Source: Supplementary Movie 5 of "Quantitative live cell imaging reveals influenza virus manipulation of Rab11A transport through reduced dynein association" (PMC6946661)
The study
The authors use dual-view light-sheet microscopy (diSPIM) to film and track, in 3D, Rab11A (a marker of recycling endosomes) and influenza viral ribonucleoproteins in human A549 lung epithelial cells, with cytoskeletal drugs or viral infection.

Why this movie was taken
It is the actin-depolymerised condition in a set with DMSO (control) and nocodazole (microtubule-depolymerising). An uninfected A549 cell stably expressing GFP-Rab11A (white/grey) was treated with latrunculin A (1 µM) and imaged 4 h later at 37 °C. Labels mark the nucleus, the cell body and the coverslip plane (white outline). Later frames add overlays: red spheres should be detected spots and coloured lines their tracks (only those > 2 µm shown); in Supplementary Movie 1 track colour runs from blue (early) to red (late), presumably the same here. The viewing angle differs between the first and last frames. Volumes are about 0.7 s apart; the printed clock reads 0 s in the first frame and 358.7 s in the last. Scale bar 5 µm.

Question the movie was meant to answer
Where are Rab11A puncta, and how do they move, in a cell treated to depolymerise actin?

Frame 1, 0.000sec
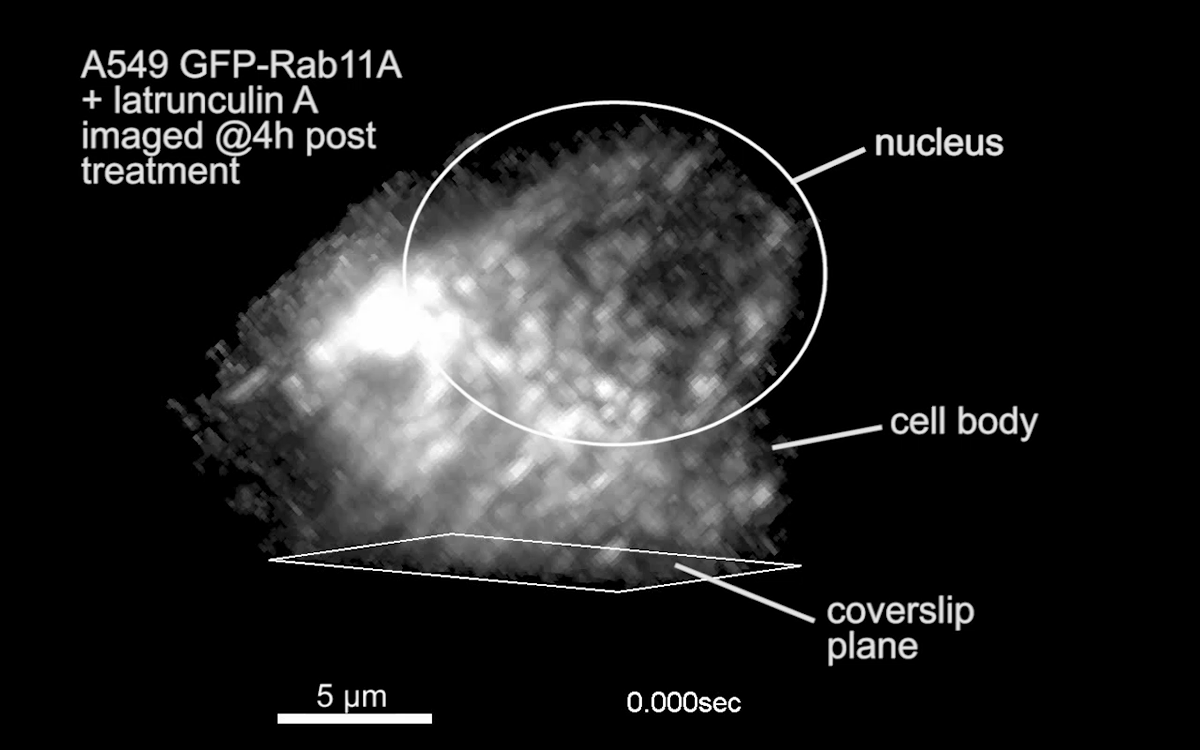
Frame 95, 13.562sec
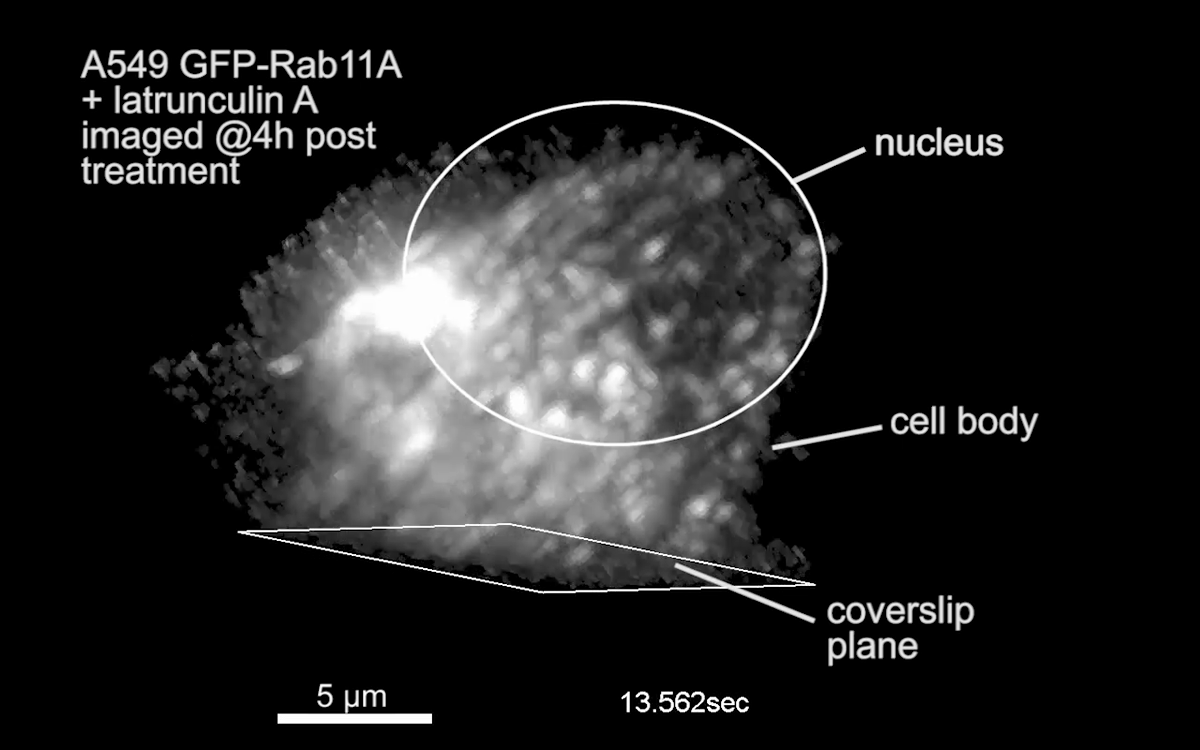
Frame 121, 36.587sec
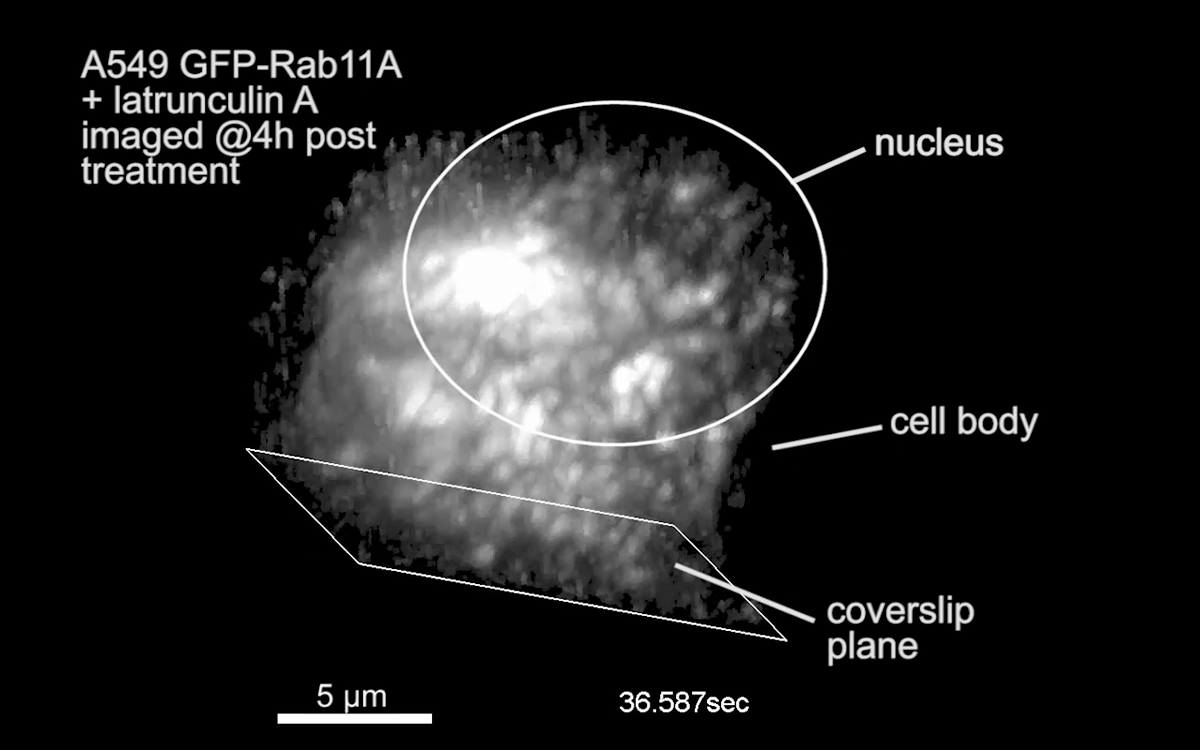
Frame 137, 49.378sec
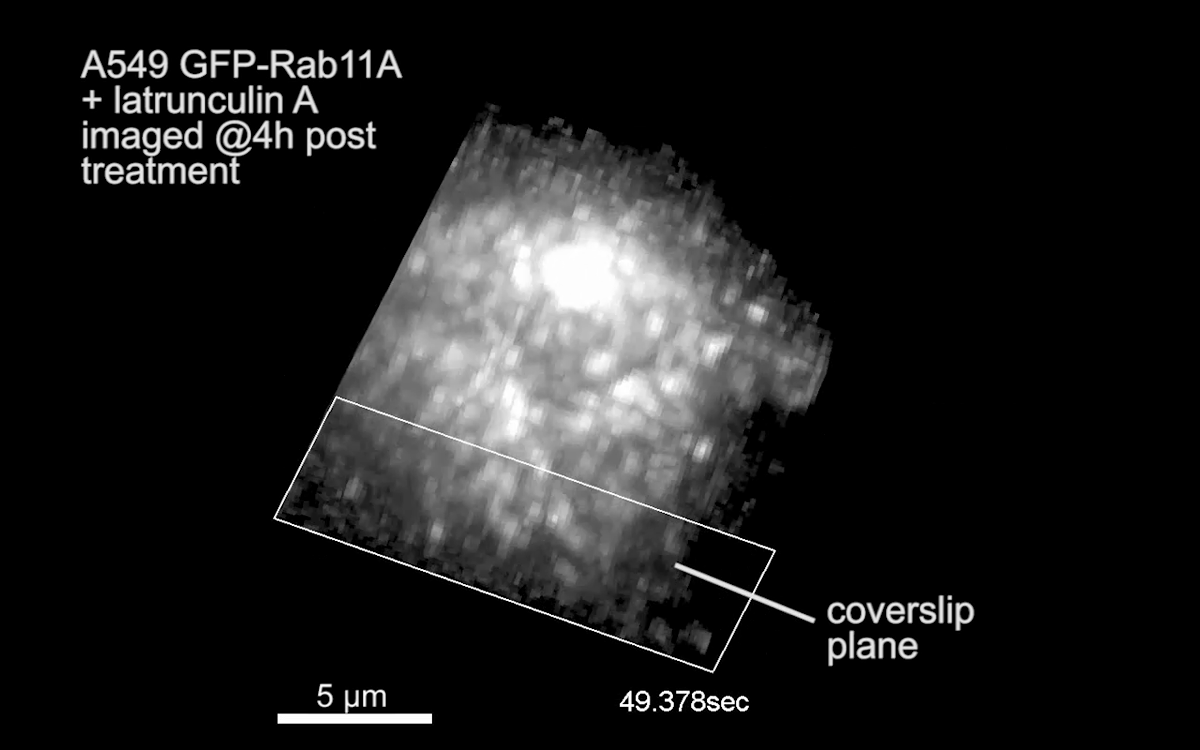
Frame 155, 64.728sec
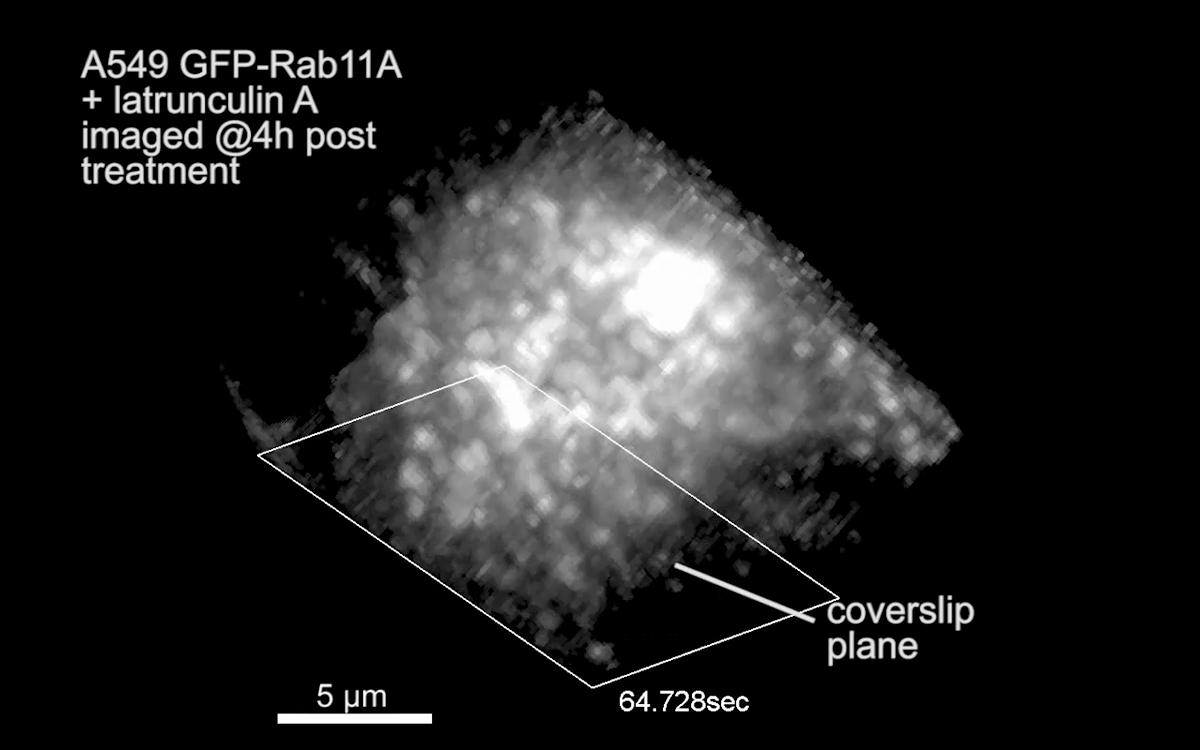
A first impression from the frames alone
A second bright Rab11A concentration may form during the recording, rather than being there from the start. At 0 s the cell shows one intense Rab11A mass with only separate, moderately bright puncta below it toward the nucleus. Several bright puncta stand out there by 13.6 s, a clump by 36.6 s, a streak at about 60-65 s and a row at about 77 s. From about 93 s onward a second near-saturated area persists. During the frozen 183 s turn, views around frames 443-464 come close to the opening orientation (lobe on one side, nuclear end on the other, similar coverslip outline), yet they show two bright areas where the opening shows one. The earlier notes treated the layout as constant. If real, the actin-depleted cell is gathering endosomes into a second perinuclear centre within about 1.5 min, perhaps by dynein-driven collection at microtubule minus ends, tethering, or a split of the recycling compartment. A display contrast change, a different projection or rendering, the remaining elevation difference and depth overlap are serious alternatives. The step-by-step events are not one tracked object.

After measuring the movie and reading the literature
Second endosome patch was mostly there already
In the one actin-depleted cell filmed, a second zone of recycling endosomes was already among the brightest at the start; part of it filled in over about a minute, but the zone as a whole changed by only about a tenth on the displayed scale, so a newly built centre is not shown.

First, what could not be tested: the raw volumes are not available, so integrated GFP in a fixed 3D region was not measured, and no second uninfected latrunculin cell exists among the movies. Everything below is 1 event in 1 cell, read from a clipped display.

Rab11A endosomes in this cell sit mainly in a very bright mass beside the nucleus. The first reader saw a second bright area later and asked whether it forms during the recording.

The camera turns while time runs, so I recovered it from the coverslip outline. The views the reader compared are about 28-50° apart; the mirror image of frames near 375 is a better match. Back-projecting the frozen 183 s turn places the second area about 5 µm from the main mass, as two spots, S1 and S2.

The area was not empty at 0 s. S2 read 213 on the 0-255 display and S1 187, and the zone outshone 99% of comparable areas away from the main mass. A spot near S2 is recovered by 14-44 s. S1 dropped to about 150 at 25-36 s and rose to 207-216 by 77-88 s; the reconstructed zone went from about 163 to 184. This precedes the overlay change at frame 193.

Several measurements speak against a new centre. In near-matched views the zone's ratio to the rest of the cell is 1.67 at 0 s and 1.72 at 183 s. At the single frozen time, angle alone moves the zone over 192-209, a range that includes its 0 s value. Its change is unremarkable among cell locations, and a two-peak test already finds a second peak in frame 1, though the drawn ellipse may help it. On the other side, S1 at 25-36 s lies below its whole frozen range, re-rendering at the opening camera keeps two areas, and the zone remains bright for minutes.

The plainest reading is that mobile endosomes regrouped inside an already enriched zone. The change lies within local variation in the DMSO movie, an imperfect 2D comparison, and the paper shows foci stalling, fusing, splitting and dissipating. Cause is untested: no inflow was tracked and no centrosome or microtubule marker is present.

What I read of the paper does not report this event; it reports faster, straighter motion. PMC2533098 likewise found faster endosomes after latrunculin. What is new is small: a modest brightening in one cell.

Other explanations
1. New second centre built by directed gathering or splitting: about 8%. For: S1 rises and persists. Against: zone present at 0 s, matched-view ratios 1.67 and 1.72; early peaks in the clump windows lie up to 2.6-3.9 µm from the zone centre; no tracked inflow, no centrosome or microtubule marker.
2. Viewing angle alone: about 12%. For: at frozen 183 s the disc varies 192-209 and peak prominence 0-45 with angle, covering the 0 s values. Against: S1 at 25-36 s (about 150) lies below its frozen range of 190-227, which caps its true brightness if the rendering is MIP; the re-rendered volume keeps two areas.
3. Display or overlay change at frame 193 alone: about 8%. For: haze and spheres change the look. Against: S1 rises earlier and levels match across 193.
4. Main-mass dimming alone: about 7%, and a likely contributor. Its course cannot be read: clipped before 193, covered by spheres after.

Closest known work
PMC6946661 (source, passages opened): Fig. 2 and Movie 2 show GFP-Rab11A foci merging, stalling, splitting and dissipating. Same: local accumulation over tens of seconds. Differs: individual foci, not a zone.
PMC2533098 (passages opened), nearest outside paper: latrunculin A nearly doubled the proportion of fast-moving myosin-Vb particles. Same: faster recycling-endosome motion after actin loss. Differs: no second cluster.
PMC4131108, PMC4071412, PMC5021521: abstracts only, background.
Four searches (29-31, 36) found no report of a second Rab11 centre forming in minutes. Left as new: only a modest zone-level brightening in one cell.

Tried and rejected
- The reader's view match (443-464 against frame 1): about 28-50° apart; replaced by mirrored frames near 375.
- Whole-frame saturated-pixel counts: confounded by angle and spheres.
- First outline fit through the edge-on turn failed, redone.
- Ranking S's change among cell locations: gave 0.56-0.74, against the claim, but dominated by edge errors.
- Grey-level quantiles across frame 193: pixel selection changes, unusable.
- Two-peak prominence: does not show a new peak; early values may include the ellipse.

